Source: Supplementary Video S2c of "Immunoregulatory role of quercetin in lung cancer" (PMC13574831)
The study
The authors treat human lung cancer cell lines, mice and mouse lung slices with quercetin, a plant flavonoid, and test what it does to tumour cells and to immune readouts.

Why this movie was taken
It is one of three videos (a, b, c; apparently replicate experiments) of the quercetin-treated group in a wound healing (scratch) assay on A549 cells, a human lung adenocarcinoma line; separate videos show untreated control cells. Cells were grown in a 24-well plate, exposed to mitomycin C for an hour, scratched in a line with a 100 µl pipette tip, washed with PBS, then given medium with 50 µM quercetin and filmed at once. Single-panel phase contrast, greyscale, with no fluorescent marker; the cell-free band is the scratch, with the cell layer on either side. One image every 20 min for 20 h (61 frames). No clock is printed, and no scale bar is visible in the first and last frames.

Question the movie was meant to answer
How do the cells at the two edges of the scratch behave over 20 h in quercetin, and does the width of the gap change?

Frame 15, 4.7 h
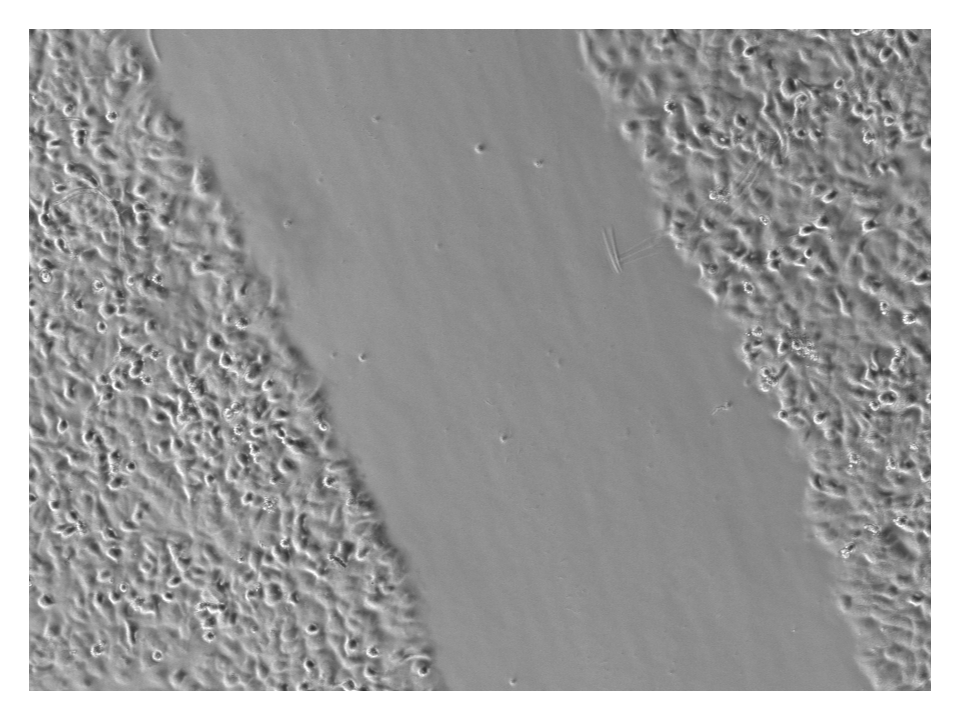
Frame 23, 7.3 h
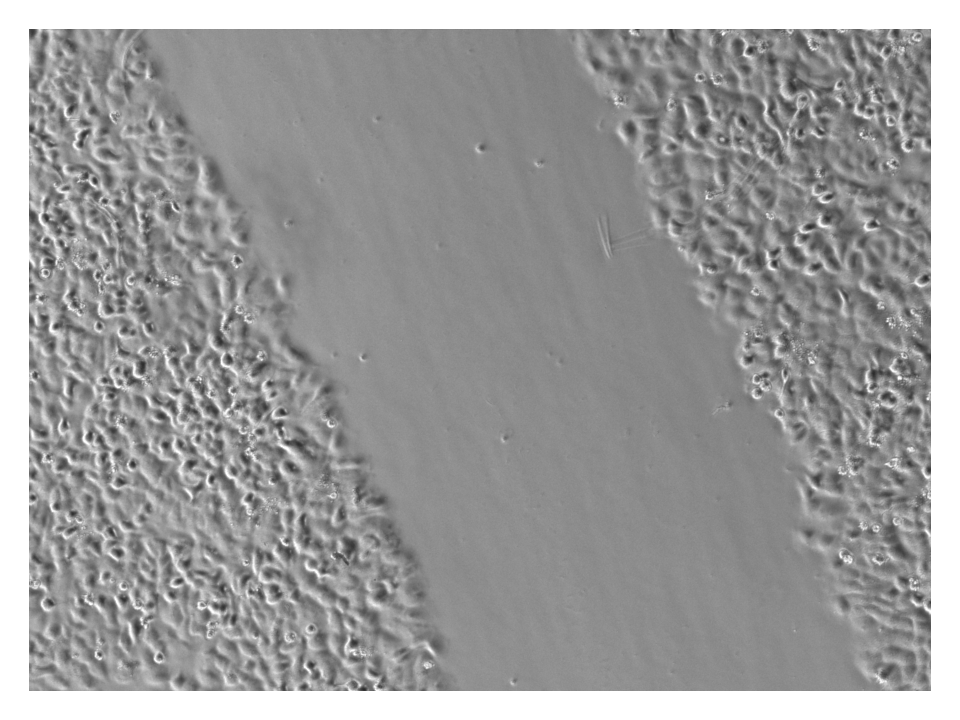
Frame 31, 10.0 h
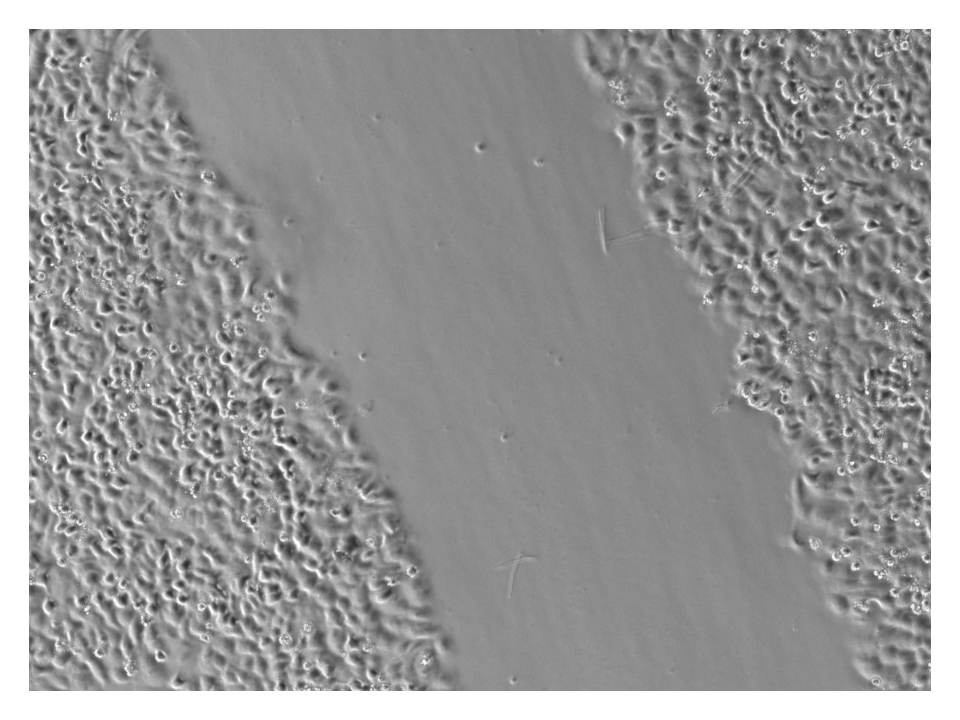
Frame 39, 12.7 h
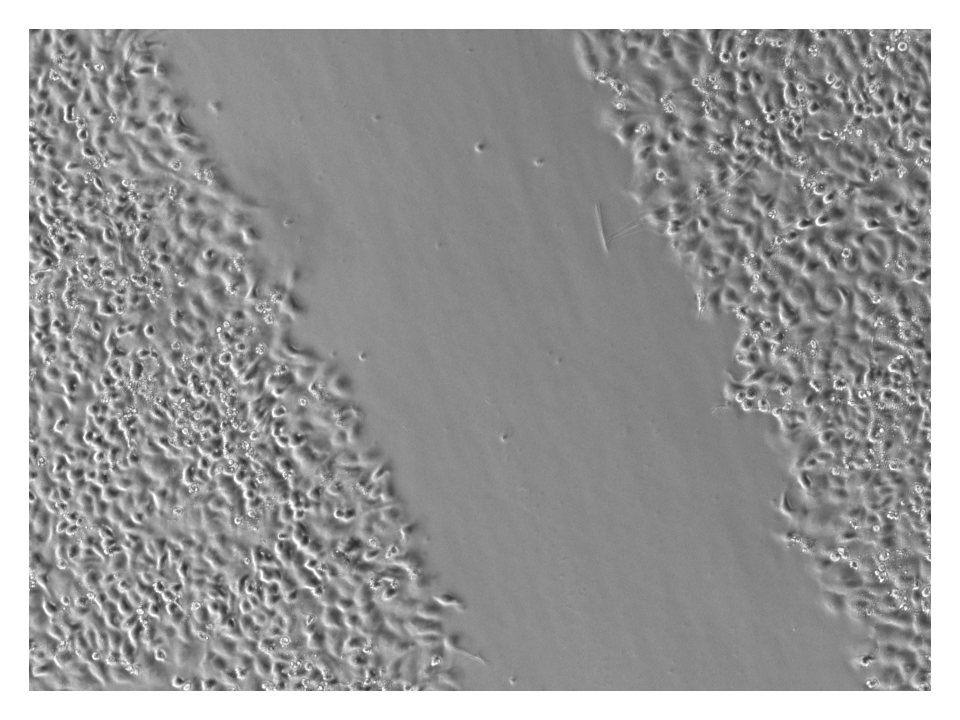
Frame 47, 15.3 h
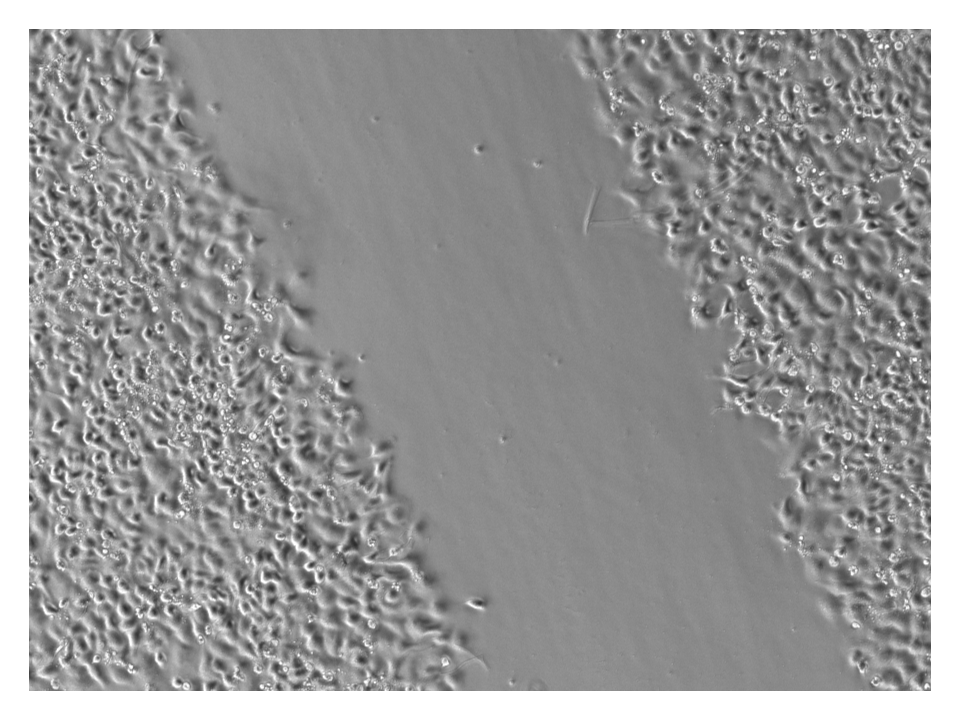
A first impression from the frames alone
Openings form close to an earlier speckled cluster and outward bulge. In the frames, a bright beaded cluster sits by the middle of the right margin at 4.7-6 h, the same stretch bulges into the gap by 8-10 h, and cells there arch around smooth spaces from about 15 h to 20 h. The notes treat these separately. Inference: a damaged or dying group at the cut may have weakened local junctions, letting neighbours advance first and then pull apart, so the openings could be a delayed result of local damage. Two openings in one region could also coincide by chance.

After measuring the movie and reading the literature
Edge openings not linked to earlier dying cells
In one scratch-wound movie two or three small openings form at one stretch of edge near cells that had rounded up or broken down earlier, but in four comparison movies openings were no more common near such cells than elsewhere, so a causal link is not supported.

The causal claim first: it fails the test that could be run, and the decisive ones (death dye, E-cadherin, tension) cannot be run on these movies. Across four scored A549 comparison movies, openings were nearer to early bright spots than chance in 0 of 4 (28 detector calls).

What is seen. S2c has two early clusters near the middle of the right margin: beads at (800,345) from 2.7 h, looking like cell breakdown, and a clump of rounded cells present from frame 1. The clump becomes the bulge tip; the beads hardly move. The bulge is real at 10 h (up to 65 px, margin median 24) but not exceptional at 20 h. Three openings follow. O1 seems to be an inlet closed by an arm at about 14.7 h; O2 is already visible behind the clump at 10.7 h; O3 opens at about 14.5 h between stretching cells. Only O3 reaches gap-like smoothness throughout 17-20 h; O1 and O2 may be covered by thin cell. Ring points trace to the same edge stretch, but about 4 of 16 end on open gap and say nothing about cells.

What speaks for the reader. O1 and O2 sit at the 0.96-0.99 percentile for early bright spots; a few openings in other movies also rank above 0.9; the five S2c openings together lean the same way without significance (p 0.18-0.30). O1 and O2 are one adjacent pair, chosen because of the coincidence.

What speaks against. The beads lie 61-67 px from O1 and O2 with cells between. Only 3 of the 14 strongest early speckle peaks near the S2c margins have an opening within 70 px, all in this stretch, and the strongest peak has none. Of four edge clumps followed in S1b, S1c and S2b, none gave a comparable opening by eye, although one S1c clump holds a smooth patch and has a borderline detector call nearby (0-1 of 4). Similar smooth spaces appear without clumps in untreated S1b and S1c.

Best reading, inferred at about 0.6: front cells advance and stretch unevenly, leaving or enclosing small spaces. The detector misses O1 and O2 and most of its calls were unchecked, so no rates or drug effect are claimed.

The paper measures only gap area; the Fig. 5 image was unavailable. Delayed death after scratching is in PMC3167843 and holes in moving monolayers in PMC13469578. What remains is one described site, of low interest.

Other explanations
(1) First reader: dying cells weaken junctions, neighbours advance, then pull apart (0.1). For: right order in time; O1/O2 near. Against: beads stay 61-67 px away with cells between; bulge tip is another clump present in frame 1; 0 of 4 movies show the association; of the 14 strongest early speckle peaks near the S2c margins, 3 have an opening within 70 px (all three in this one stretch), and the strongest (left margin, (282,434)) has none (coordinates).
(2) Rounded clump left by the scratch seeds flanking openings (0.2). For: O1 and O2 flank it; O2 ring tracks touch it. Against: of 4 clumps followed elsewhere (S2b 1, S1b 2, S1c 1) none showed a comparable opening by eye. Counter-evidence: a smooth patch does appear inside the S1c clump area at f35-55, and the detector flagged one borderline site (81 px area; threshold 80) about 80 px from that clump, so 0-1 of 4.
(3) Openings covered by thin lamellae rather than bare: not excluded for O1 and O2, compatible with any of the above.
(4) Quercetin-specific tearing (<0.05): similar spaces in untreated S1b and S1c; no rate comparison was made.
Remaining probability (about 0.05-0.1): unresolved or mixed.

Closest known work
Nearest opened: PMC3167843 (passages): latent cell death hours after a scratch in the classical assay (its Fig. S2), and damage signals tested on sheet movement. Same: delayed death after a scratch. Differs: the passages read describe no later openings; lysate and ROS inhibited movement. PMC13469578 (passages): model of spontaneous holes from local stress in moving monolayers, citing MDCK experiments. Same: holes in a moving sheet. Differs: no scratch edge or clump. PMC7991799 (passages): debris as a segmentation artefact in scratch images. PMC4309897 (abstract only): gap closure over non-adherent areas. Left as new: only the description of one A549 edge site where openings flank a clump present from the cut; no new principle is shown.

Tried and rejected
A check detector was contaminated by the blank frame border; a check margin readout returned zeros and its detector crashed (only its kymographs are used); both redone in a check. That detector misses O1 and O2, which were added by hand to a check, and most of its 28 calls elsewhere were not checked by eye, so it gives neither sensitivity nor a treated-versus-control rate. The spatial test uses fixed image coordinates, not positions carried with the cells. S1c gave values below random (p 0.98-1.0 for f9-19), which may reflect a bias of the measure. A weak effect is not excluded.

